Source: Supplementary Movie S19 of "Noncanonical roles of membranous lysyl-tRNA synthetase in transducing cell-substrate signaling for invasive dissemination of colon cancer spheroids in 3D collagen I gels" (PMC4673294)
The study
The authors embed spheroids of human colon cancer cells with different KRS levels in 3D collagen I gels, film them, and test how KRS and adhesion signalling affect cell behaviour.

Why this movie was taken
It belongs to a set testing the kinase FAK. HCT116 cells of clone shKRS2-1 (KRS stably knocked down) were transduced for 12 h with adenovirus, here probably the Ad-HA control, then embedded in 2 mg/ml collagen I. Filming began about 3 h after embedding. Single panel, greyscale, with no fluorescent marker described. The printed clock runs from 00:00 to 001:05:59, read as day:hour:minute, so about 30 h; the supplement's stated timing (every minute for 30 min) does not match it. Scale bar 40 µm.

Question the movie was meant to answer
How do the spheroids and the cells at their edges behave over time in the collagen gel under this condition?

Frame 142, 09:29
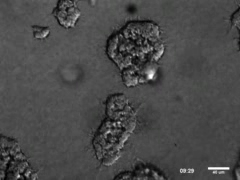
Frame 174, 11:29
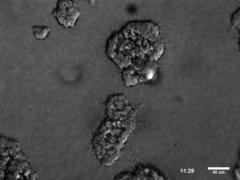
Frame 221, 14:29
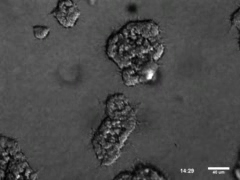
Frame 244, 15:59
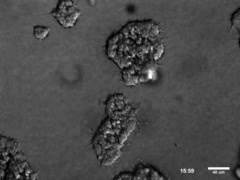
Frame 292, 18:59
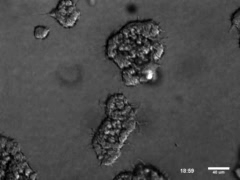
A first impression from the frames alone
A cone with a long line into the gel is built over hours, then held more than 10 h without the cell body following. Seen: a flap becomes a point (about 09:29-14:29), then a cone with a thin line about 20 µm beyond its tip by 18:59. Both persist to the end and no cell body advances. Known: in invading carcinoma clusters, a leading protrusion with traction is usually followed by cell-body movement or strand formation. Inference: these knockdown cells may manage protrusion and anchorage but fail at adhesion turnover, matrix clearing or rear release. That would place the block after polarisation rather than before it, which is more specific than 'no invasion'.

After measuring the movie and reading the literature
A stalled tip on a cancer cell cluster
One small cluster of KRS-depleted colon cancer cells slowly grows a pointed tip with a thin line about 20 µm long and holds it for 9-12 hours, but two tips in one of the paper's films of normal cells also stayed put for about 9 and 19 hours, so this one pause is not evidence for a specific KRS defect.

Against my reading first: the matched parental control (S17, same control virus) showed no edge site held over its last 10 h, and the parental stalls I rely on are two tips in one untransduced movie. The tests that would settle mechanism (adhesion lifetime, laser cutting, collagen label, rescue) cannot be run on these files.

The movie is Fig. 5C row 3: HCT116 shKRS2-1 with control virus, scored 0/15 for dissemination. Its 472 frames contain 61 real images at half-hour intervals.

The observation is real, for one cone. The left corner of the small top spheroid retracts early, then advances from about 7.5 h, about 5 px (10 µm), to 18 h, and stays within about 2 µm for 12 h. A line appears from about 16 h, first near the cone and last at its far end, reaching about 19 µm by 21.5 h. It holds for 8.5 h at three to four times background contrast. The cone's shoulder spreads by 2-5 px and the spheroid's area grows about 10%, but its centroid shifts only about 1.5 px and no cell body moves out. Drift is 0.4 px or less and control rows are flat, so this is not registration error.

The interpretation does not follow from this. It treats a stationary tip as abnormal. In parental S1, one wedge kept its tip in place from 13 to about 22 h, after which a spindle-shaped cell ran out along it by 30 h; a second, satellite cone stayed put from 11 to 30 h, within a looser 8 px. The first hold is shorter than the 12 h here, the second longer; tracking failed at a few time points. Both are broader than this cone and no thin line was measured on them. The main movie stops 12 h after its cone did, so later following is not excluded. In S2, one cluster of the same clone extends and retracts a broad front and appears to bridge to a neighbour.

What remains is that knockdown spheroids protrude yet seldom disseminate, which the paper calls static and attributes to weak ERK/paxillin-dependent adhesion and force. Failed matrix clearing as the only limit is disfavoured by the paper's MT1-MMP result, read in text only. Adhesion turnover, rear release, and whether the line is membrane or fibre are untested. Protrusions that grip collagen before body movement are known in other spheroids, as are protrusions of EMT-induced cells in gel.

I regard this as probably an ordinary long-lived protrusion. A lower rate of tip-to-advance conversion in knockdown cells remains possible but needs counts from many movies.

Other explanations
1. Post-polarisation block caused by KRS loss (first reader), about 0.2. For: no advance in 12 h; 0/15 dissemination; paper reports low paxillin and ERK and proposes too little contractile force; 0 held sites in parental S17. Against: 2 long holds in parental S1, one followed by advance; extending front in S2. The tests it needs (adhesion lifetime, laser cutting, collagen reflection, KRS rescue, tip lifetimes in many movies) cannot be run here. Matrix clearing as the sole limit is disfavoured: the text says MT1-MMP did not cause dissemination of knockdown cells.
2. Line is a tensed or bundled collagen fibre, not membrane. For: thin, straight, fixed. Against pure fibre: contrast rises outward over 6 h, though progressive bundling could do that. About even; undecidable unlabelled, and compatible with the main explanation.
3. Focus or drift artefact, about 0.05. For: part of the brightening is stepwise. Against: drift 0.4 px or less; control rows stay at 0.06-0.08.
4. Guidance toward the isolated group: the line passes above it and its centroid moves 1 px or less after 9 h; not supported.
Remaining probability, about 0.1: other causes.

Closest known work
Nearest: PMC10605924 (passages opened): spheroid cells send 30-100 µm protrusions that grip collagen via α2β1, pull it in by myosin II and persist while bodies cross; blebbistatin cut outward invasion by 91%. Same: long protrusions precede body movement. Differs: other cell types, basement membrane, labelled collagen. What is left as new here is only one unlabelled case of a tip that did not advance within filming.
PMC3534040 (passages opened): EMT-induced MKN-1, A549 and Panc-1 cells extend microtubule-supported protrusions in collagen gel; relevant as shKRS cells are called partly EMT. Differs: no KRS; no stalling times in passages read.
PMC11053316 (passages opened): colorectal spheroids in collagen, APC/formin/Arp2/3; calls HCT116 non-invasive. No held cone in passages read.
PMC4673294 (source, opened): same material, static phenotype, no protrusion timing in passages read.

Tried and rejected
Focus/drift as cause. Fixed-threshold tip trace: jumped between thresholds, gave late slopes of either sign, so neither supports nor refutes the hold; I relied on checks. Edge-site persistence as a knockdown v parental contrast: S1 segmentation failed, main counts (1, 2, 3 sites on three spheroids) include debris and an out-of-focus body, S20 counts may include background texture, and the metric was not validated on moving edges; its 0 in S17 goes against my reading and is reported as such. Isolated group as target.

